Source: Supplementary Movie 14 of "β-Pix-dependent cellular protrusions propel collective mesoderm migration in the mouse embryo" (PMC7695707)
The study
The authors film the mesoderm, the cell layer between the epiblast and the visceral endoderm, in living cultured mouse embryos at about E7.5. They compare wild-type embryos with embryos lacking β-Pix (Arhgef7), an activator of Rac1 and Cdc42, in the epiblast and its descendants.

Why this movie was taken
It is the wild-type case for following individual cells of the mesodermal wing in 3D; a separate movie shows the mutant. Membrane-GFP (green) outlines cells. Selected mesoderm cells were outlined by hand in confocal sagittal sections and rebuilt as solid surfaces, apparently one colour per cell; these colours are labels, not a measured signal. White arrows appear to be each tracked cell's displacement over the whole movie, already drawn in the first frame. Thin multicoloured lines appear to be the tracks of cell centres, coloured by time. Single panel, 12 frames, no printed clock; the paper's 3D analysis uses 5 min intervals, but the interval is not confirmed for this file. Scale bar 10 µm. Embryo orientation is not labelled.

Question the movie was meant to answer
How do individual mesoderm cells, and cells near one another, move and change shape over time within the wild-type tissue?

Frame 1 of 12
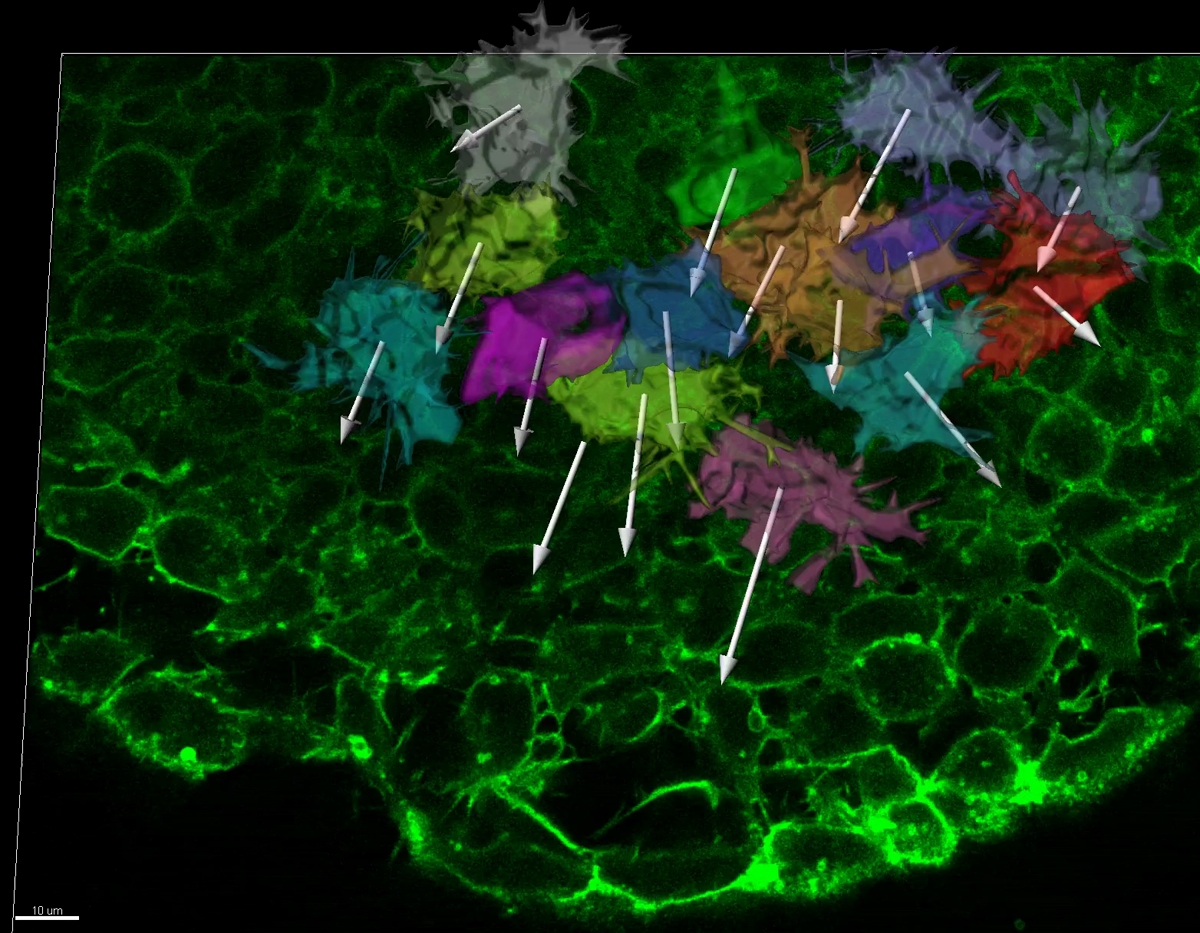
Mesoderm cells at this stage have left the epiblast through the primitive streak, undergoing epithelial-to-mesenchymal transition, and are migrating as a wing between epiblast and visceral endoderm. In other migrating mesenchyme, Rac1 drives branched-actin protrusion at the front and Cdc42 helps orient it, while contacts with neighbours and matrix guide and restrain each cell. β-Pix activates both GTPases, so this wild-type embryo sets the baseline for how cells coordinate protrusion, shape change and direction when that activator is present.

The tracked cells already look mesenchymal: their reconstructed surfaces are irregular and bristle with short spikes, and some extend longer processes, including branched ones reaching from one cell over its neighbour at the front of the group. Hand outlining may exaggerate the finest spikes. The cells lie close together, many touching or overlapping in this projection, with gaps elsewhere, which fits a loose but connected tissue. The large, strongly outlined cells along the embryo's margin are probably visceral endoderm.

This single frame cannot show motion, but the pre-drawn displacements forecast mostly shared travel toward that margin. The foremost cell has the longest path, roughly 30 µm, while a few cells at the flank and rear diverge, so the coordination appears regional rather than uniform.

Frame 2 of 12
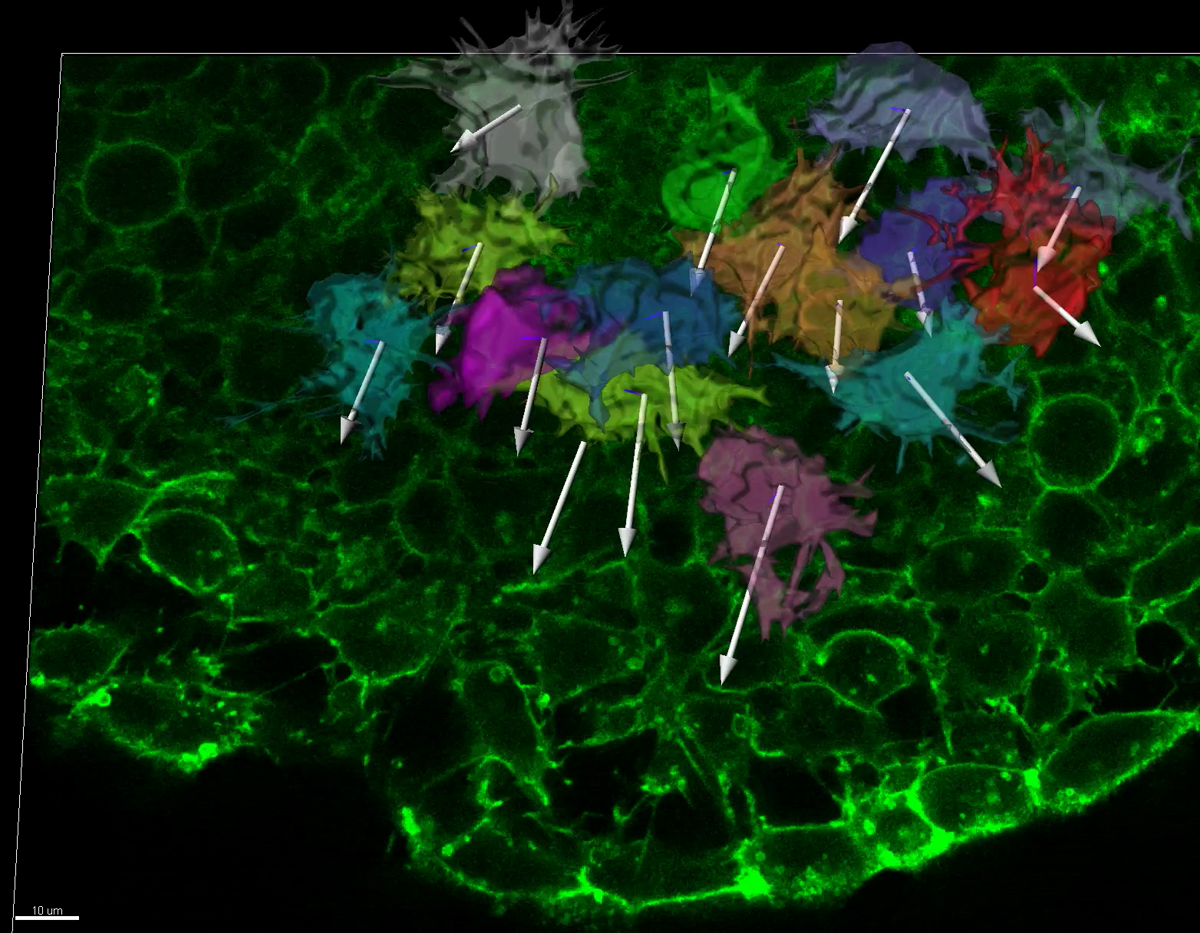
The mesoderm cells are remodelling their protrusions much faster than they move their bodies. The foremost cell has drawn in its sideways process and now sends a branched, looped one toward the margin, close to its eventual direction of travel. This process reaches roughly 7 µm beyond the earlier front, while the cell's centre advances only about 3 µm. That fits a cell probing its surroundings before committing, probably through local Rac1-driven actin assembly, though neither actin nor GTPase activity is imaged here.

Neighbours do not protrude in step. The cell behind the leader has lost the long branches that overlay it, while an adjacent cell extends a lobe over that same neighbour. At the flank, another cell sends branched processes rearward and sideways, and its centre shifts briefly against its net direction. Several other centres shift mostly sideways by 2–4 µm, but untracked membranes around them slide 1–2 µm the same way, so part of this step is the whole tissue moving rather than cells crawling. Contacts look transient, although overlap in projection cannot prove touching.

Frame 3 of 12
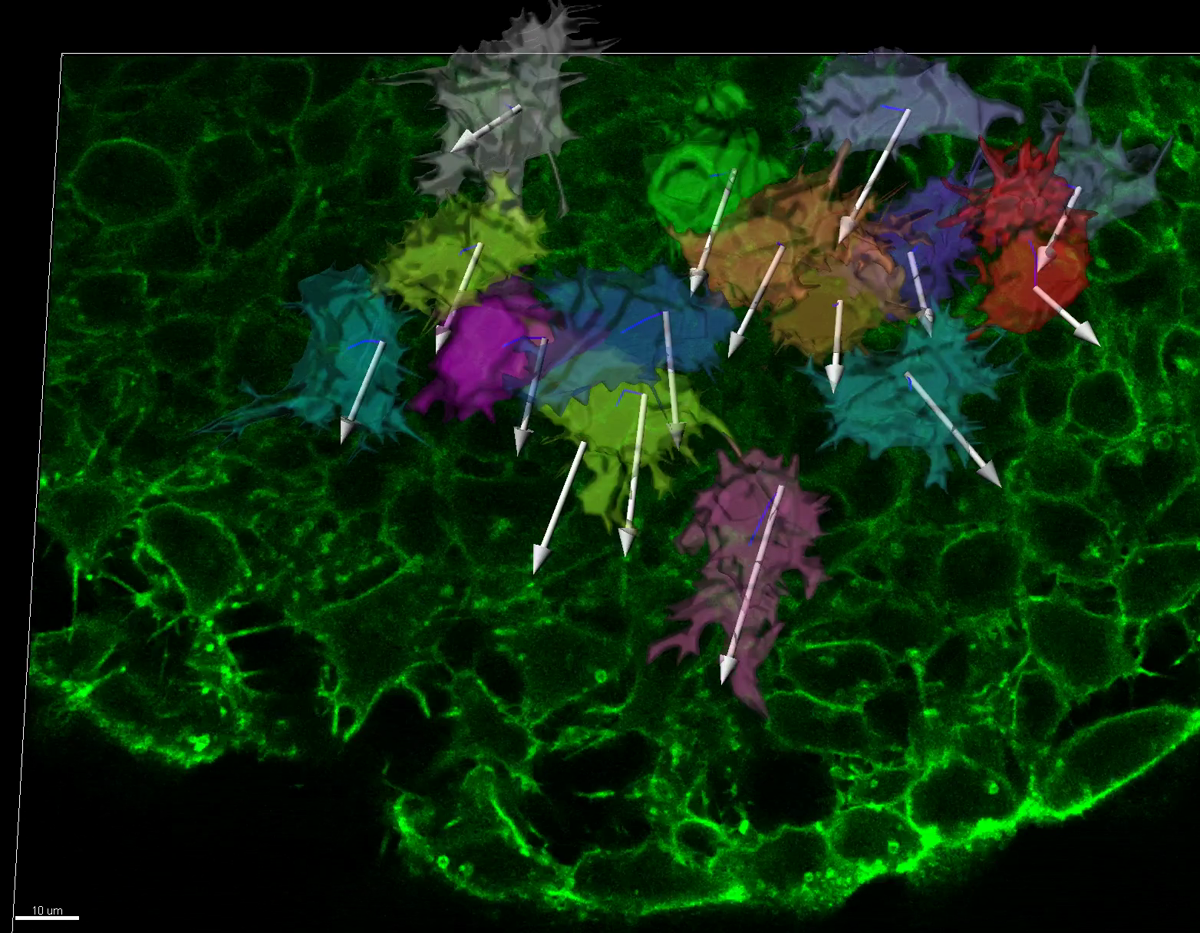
The foremost mesoderm cell now turns exploration into movement. Its looped process has given way to a broader, forked extension, whose tip lies about 12 µm closer to the embryo's margin. Its centre advances roughly 7 µm along the eventual path, but its rear only 3–4 µm, so the cell elongates. This supports the probing idea: a favoured protrusion probably anchors and pulls the body forward before the rear releases, although adhesion and contractility are not imaged.

The cell behind it sends a forward lobe, plus a thin process that appears to reach the leader's rear, a possible contact in this projection. Farther back, a cell becomes compact, leaving a small piece apparently separate, perhaps a retracting tail whose link was not reconstructed. One flank cell has withdrawn the branches it had over its neighbour.

Many centres still shift sideways in the same direction. Tissue or embryo drift could contribute, so not all of this is necessarily active migration.

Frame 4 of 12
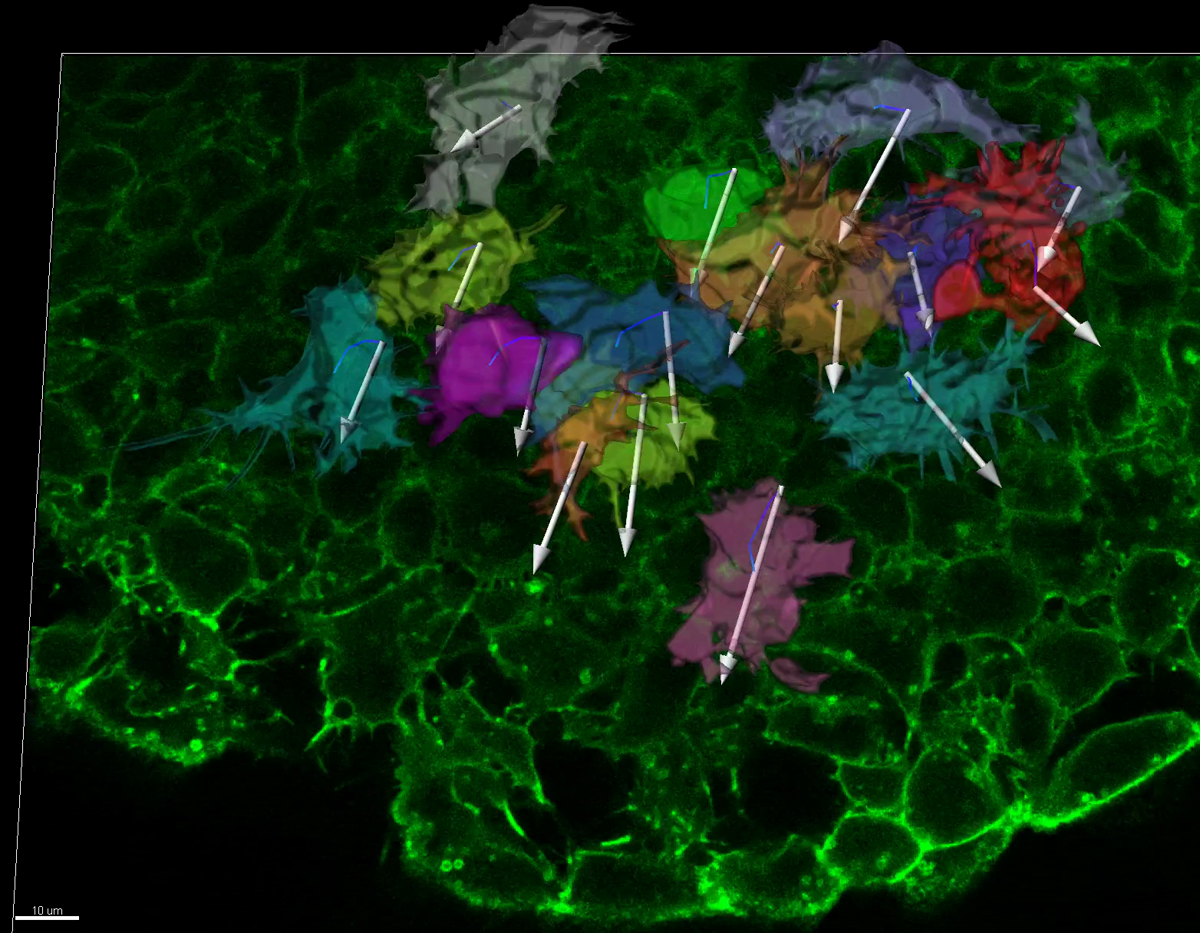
Several mesoderm cells now turn from shared sideways movement toward the embryo's margin: bends in their tracks show centres advancing roughly 2–5 µm this way. Untracked membranes beside most of the group shift only 1–2 µm in this direction, and the margin itself moves 1–2 µm on one side and hardly at all on the other. Tissue movement therefore contributes, unevenly, but does not account for the larger cell steps. Cells at the opposite flank move less.

The foremost cell completes the cycle begun earlier. Its rear advances about 4–5 µm while its forked front withdraws and a side lobe forms, so it shortens as its centre still moves forward. Rear release, probably driven by actomyosin contraction, would explain this.

Its follower has lost the thin process that reached it, supporting transient contact. Elsewhere, a flank cell lengthens fine processes sideways while its centre moves marginward, so protrusion does not simply dictate heading. A newly reconstructed branched cell overlies the follower and its neighbour; it may have just entered the tracked set, and division is not demonstrated.

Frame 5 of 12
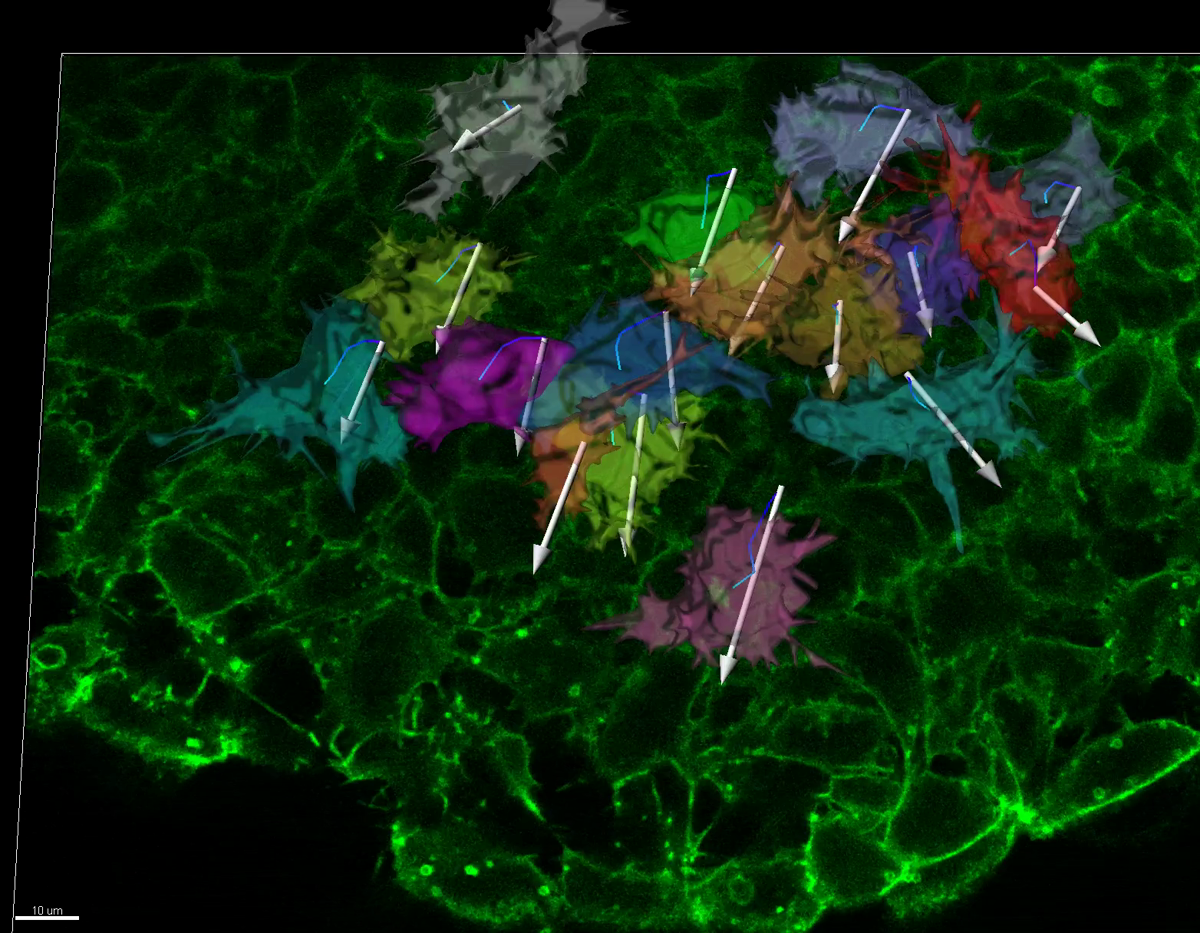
Most mesoderm cells continue marginward while replacing the protrusions around them. Several centres add about 2–4 µm, and a cell at the rear of the group now bends the same way. Untracked membranes around the group also advance 1–3 µm marginward in this step, so the shared heading belongs partly to the whole tissue, while protrusion remains each cell's own affair.

The foremost cell loses its forked front and side lobe, rounds up as its rear advances about 4 µm, and sends a pointed process to the opposite side. Its centre veers about 3 µm toward that process, of which the surrounding tissue's sideways shift could supply about 1 µm; the process may help steer it, or the cell has returned to probing after a step.

Its follower's thin forward process gives way to a broad, spiky front extending slightly farther, as if the body flowed in behind it. The branched cell beside it withdraws its forward fork while its rearward process lengthens over a neighbour. A flank cell extends a process roughly 14 µm marginward with little movement of its centre, so protrusion alone is not enough; stable adhesion and traction are probably also needed.

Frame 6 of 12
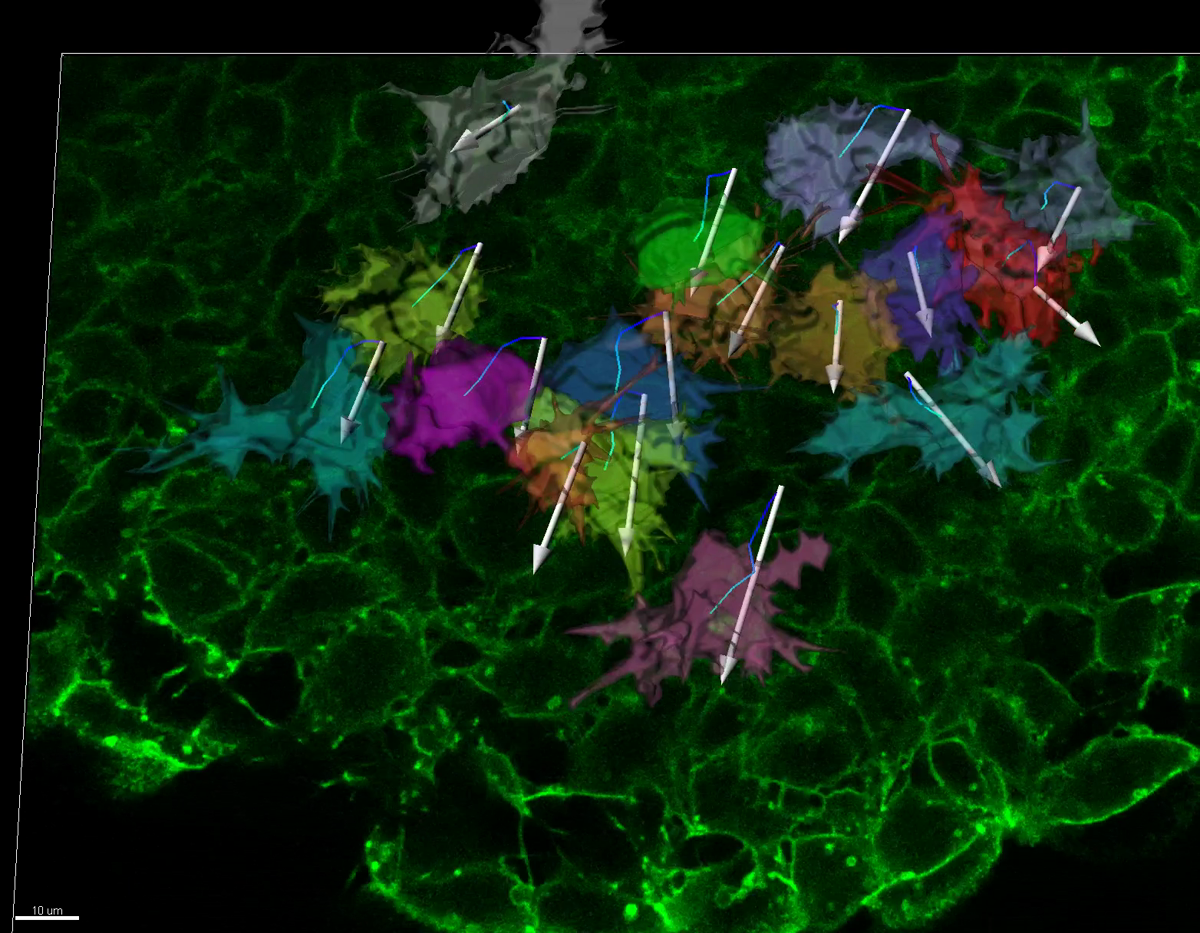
The foremost mesoderm cell and the tissue around it swing sideways together, while several cells replace extensions that did not lead anywhere. The leader's centre moves about 5 µm toward the pointed process seen earlier, and its front spreads into several branches nearer the margin while a lobe lags at the rear. Untracked membranes around and ahead of it move about 3–3.5 µm on nearly the same diagonal, leaving only about 2 µm of the leader's own, mostly marginward. This step therefore cannot tell steering by the process from being carried by the tissue.

Its follower pushes out a tapered process about 6–7 µm that appears to meet the leader again, so contact is intermittent. Behind it, another cell withdraws its lobe on one side, where the follower's rear now shows, and extends a forked process past the follower's other side, suggesting that neighbours share free space.

One mid-group cell gathers in its broad rear, leaving strands that resemble retraction fibres. Its centre jumps about 8 µm with little frontal advance, so the jump is largely a shape change, probably actomyosin-driven. The flank cell's 14 µm process has gone without carrying the body along, consistent with failed anchorage.

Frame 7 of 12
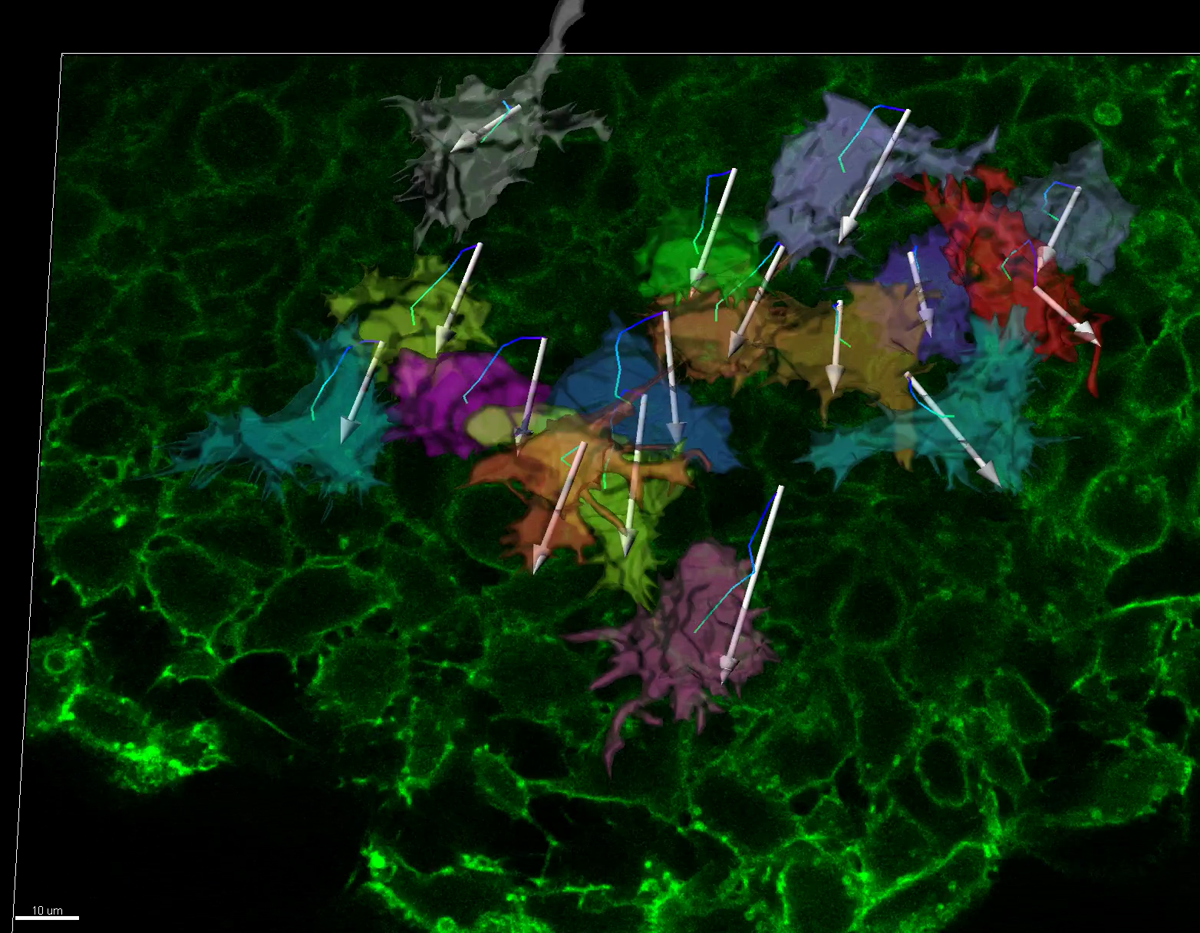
The foremost mesoderm cell keeps stepping forward on its own course while the sideways movement of the surrounding tissue stops. It gathers in its lagging rear lobe and several side branches, moves its centre another 4 µm along the same diagonal, and sends a hooked process roughly 10 µm further marginward. That is the second rear release seen in this cell, again probably contractile. With the untracked membranes around it now moving only about 0.5 µm, most of this diagonal step is the leader's own, which is better support for a heading set by its earlier process.

Many follower tracks share a bend: their sideways component fades, leaving steps of about 1–3 µm toward the margin. The untracked tissue loses the same sideways component, so this bend is largely a change in tissue movement rather than a decision by each cell.

The branched cell spreads broad lobes in several directions with little net advance, as if competing fronts cancel. Beside it, the follower widens its tip near the leader while stretching a lobe back over a neighbour. The cell behind fills its forked extension into one broad front. At the diverging flank, one cell sends a narrow process along its own eventual heading, so local direction still differs there.

